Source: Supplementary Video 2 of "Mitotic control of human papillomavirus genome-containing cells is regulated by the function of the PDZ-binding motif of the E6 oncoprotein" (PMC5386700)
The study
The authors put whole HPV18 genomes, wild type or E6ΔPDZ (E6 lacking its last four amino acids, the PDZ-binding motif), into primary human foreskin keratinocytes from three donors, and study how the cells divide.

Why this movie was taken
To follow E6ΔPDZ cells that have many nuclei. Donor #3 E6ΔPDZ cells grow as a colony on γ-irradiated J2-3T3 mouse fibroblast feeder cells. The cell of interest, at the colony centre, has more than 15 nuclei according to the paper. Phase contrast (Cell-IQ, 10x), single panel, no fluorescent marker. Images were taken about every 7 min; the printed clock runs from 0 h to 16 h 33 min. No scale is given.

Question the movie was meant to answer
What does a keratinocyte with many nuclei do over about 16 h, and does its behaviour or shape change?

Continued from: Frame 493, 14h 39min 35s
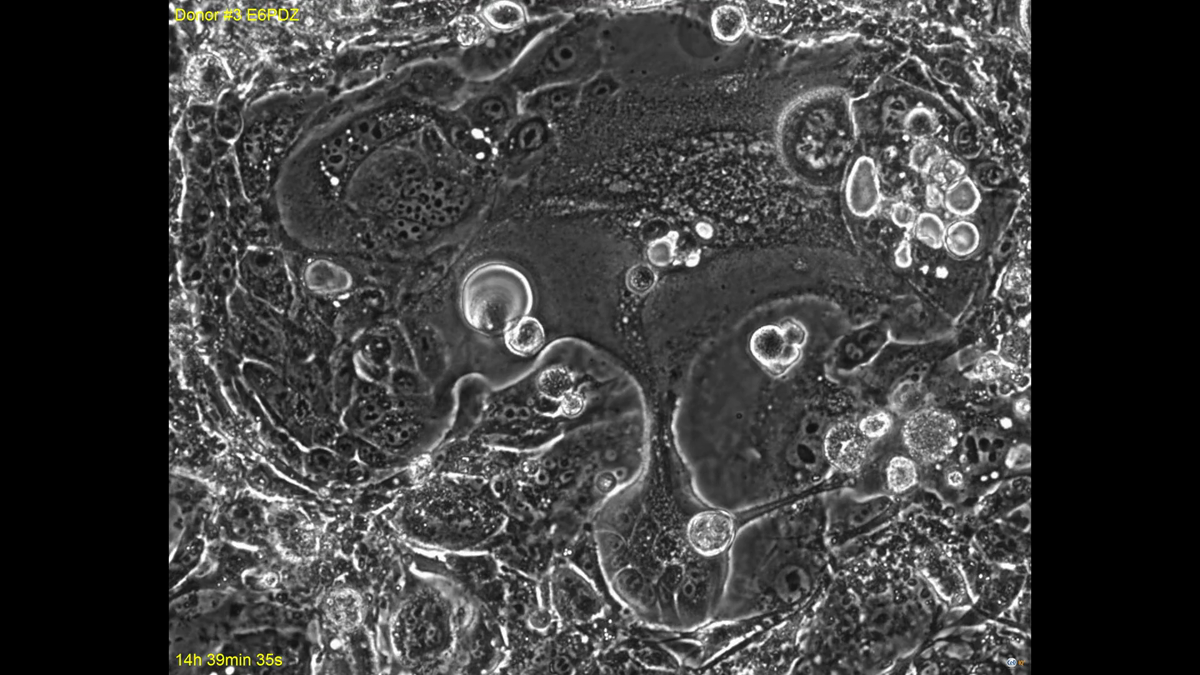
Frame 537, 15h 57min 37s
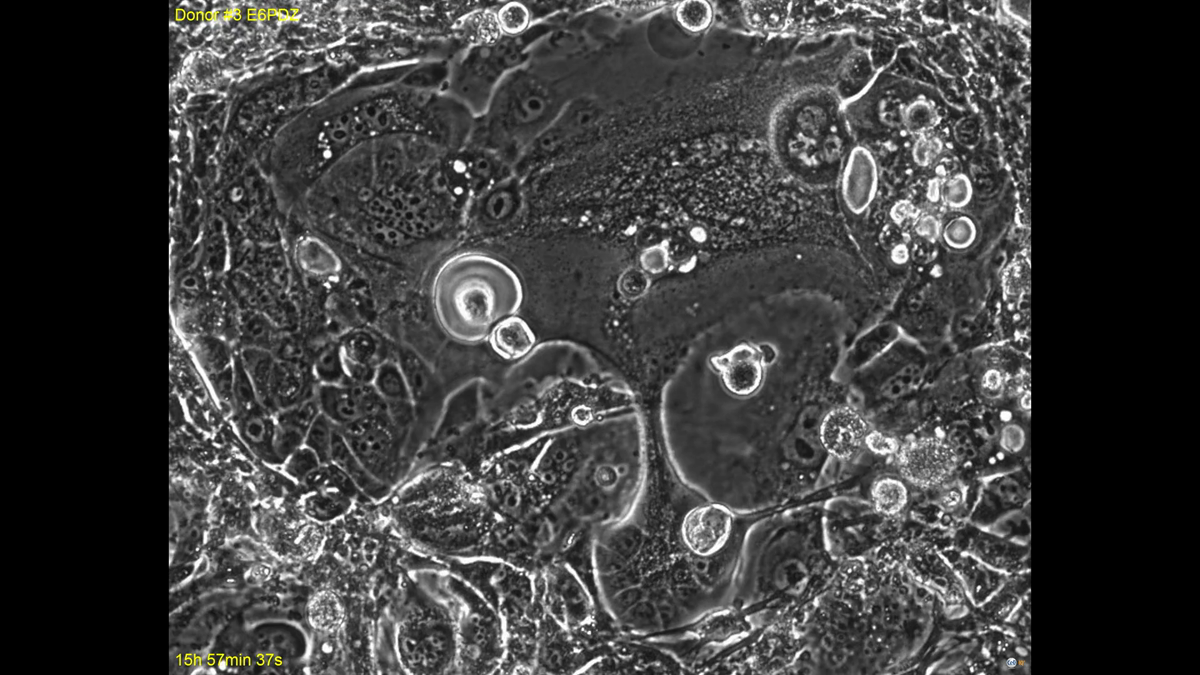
The giant cell stays flat, undivided and without clearly resolved nuclei, while pressure at the colony edge seems to be redistributed. The multinucleate neighbour still shifts outward with its nucleoli intact, but its thick, rounded front becomes flatter and more angular, as if it is spreading.

The lower left keratinocytes advance against the feeders. Their compressed, ridged layers open into a mosaic of polygonal cells, probably through active spreading plus push from behind, while feeder material gathers beneath them. One small keratinocyte there divides quickly: a dark plate-like bar crosses it by 15 h 29 min, two parallel bars, probably separating chromosomes, lie apart by 15 h 36 min, and two cells stand in its place by 15 h 43 min. Just above it, a larger keratinocyte rounds by 14 h 53 min with dark bars inside, stays smooth without a clear nucleus until 15 h 29 min, then flattens from 15 h 36 min as one outline. Mitosis without cleavage fits it, but transient compression could also explain it.

The swollen former daughter enlarges further around a shrunken core, supporting death with lost volume control. In the right flank, round bodies become fewer without all the survivors enlarging, so rupture or loss now seems likelier than coalescence alone. The lower right neighbour's front narrows the former tether's waist again.

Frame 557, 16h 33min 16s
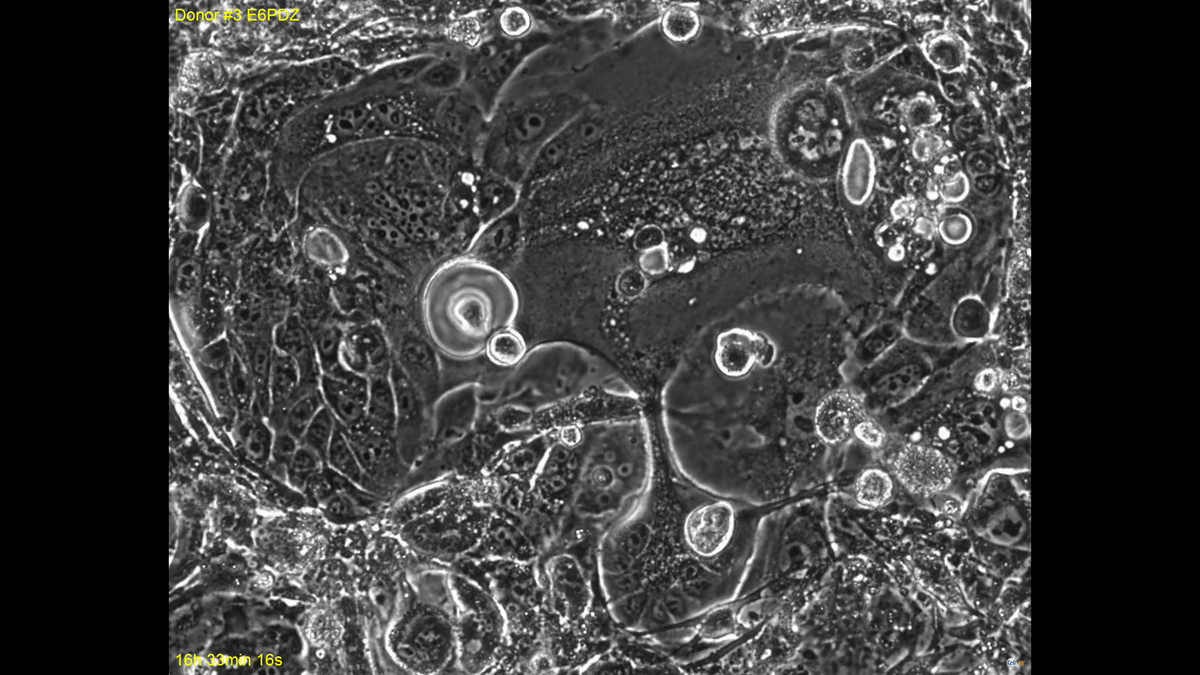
The giant cell ends the movie alive, flat and undivided, with no furrow and no clearly resolved nuclei among its granules, about seven hours after flattening began. Probable mitosis followed by exit without cytokinesis remains the best reading, but slippage cannot be told from anaphase without cytokinesis. Its border beside the multinucleate neighbour and the small keratinocytes there rises into bright, straighter edges, suggesting tighter junctional contact or compression.

Around it, the colony stays dynamic. The lower left mosaic draws out into narrow, nearly parallel cells, consistent with compression between the interior and the feeder wall. At the left edge a keratinocyte is round by 16 h 12 min, holds paired dark bars at 16 h 19 min, then flattens, and a new bright border crosses its place by 16 h 33 min, so it has probably divided. At the right edge a cell that still shows a nucleus at 16 h 19 min is round with bars inside by 16 h 26 min, and another round cell appears at the upper right only in the last image. Mitotic entry fits both, but the movie stops before any outcome. The former tether's waist thins further beside the lower right neighbour's front, without visibly breaking.

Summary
In this HPV18 E6ΔPDZ keratinocyte colony, one giant cell held many interphase nuclei in a shared, widely spread cytoplasm while its neighbours migrated. Between about 5h 53min and 6h 08min its nuclei lost their nucleoli and outlines, from the lower nucleus to the upper ones. From 5h 53min its margins also recoiled between surviving anchors. This fits a nearly synchronous entry into mitosis with cortical tension but only partial rounding, and agrees with the authors' description of a cell that attempts to divide. Cytoplasm shared by all nuclei would expose them to the same CDK1 activity.

Dark, chromosome-like specks lay in several patches until about 7h; then the thickening cell showed only coarse mottling, without visible plates or separating groups, while neighbouring cells spread over the vacated ground. From about 9h 20min the giant cell flattened, and it was largely respread by 11h 13min, as expected if CDK1 activity fell and adhesion recovered. No furrow formed. At least five neighbours divided or furrowed, three of them within about 20–30 minutes of rounding or of showing a plate, whereas the giant cell stayed without visible nuclei and contracted for more than three hours. One pair of daughters probably died. The giant cell regained ground on its left and ended at 16h 33min undivided, full of coarse granules and without clearly resolved nuclei.

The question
The movie answers partly. The giant cell clearly changed both shape and behaviour: it was spread and in interphase at 0h, retracted by 6h 36min, strongly contracted at 8h 30min, and flat again at 11h 49min and 16h 33min. It survived without dividing. The frames at 5h 47min–6h 36min best support mitotic entry, and those from 9h 20min to 11h 13min support exit without cytokinesis, but both remain inferences. Without DNA, spindle or envelope markers, slippage cannot be told from anaphase without a furrow. Cleavage in nearby E6ΔPDZ keratinocytes shows that these culture conditions and the mutation do not block cytokinesis as such. One cell, with no wild-type giant cell to compare, cannot show that losing the PDZ-binding motif caused this behaviour or its multinucleation; the paper's other clips include abnormal division in wild-type cells too.

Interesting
1. The giant cell showed no clear nuclei about seven hours after flattening began. Its chromosomes may have formed many micronuclei hidden among granules, or its nuclei may have failed to re-form. Confidence is moderate that clear nuclei were absent, low for the cause. Live H2B and lamin reporters with a cyclin B1 sensor would test this.

2. The upper-left neighbour, with many nucleoli packed into pale nuclear lobes, remained in interphase while the giant cell contracted. Its nuclei could come from an earlier failed mitosis, endoreplication or fusion, and its timing suggests a separate cytoplasm. Confidence is moderate for multinucleation, low for origin and for the number of nuclei. A nuclear-envelope stain, plus lineage imaging of mixed, differently labelled cells, would separate these routes.

3. An oval body with nucleus-like structures persisted at the giant cell's right border from start to end, through the whole contraction. It may be an engulfed cell, or one lying on top. Confidence is low. Confocal membrane imaging with E-cadherin and LAMP1 staining would distinguish overlap from engulfment.

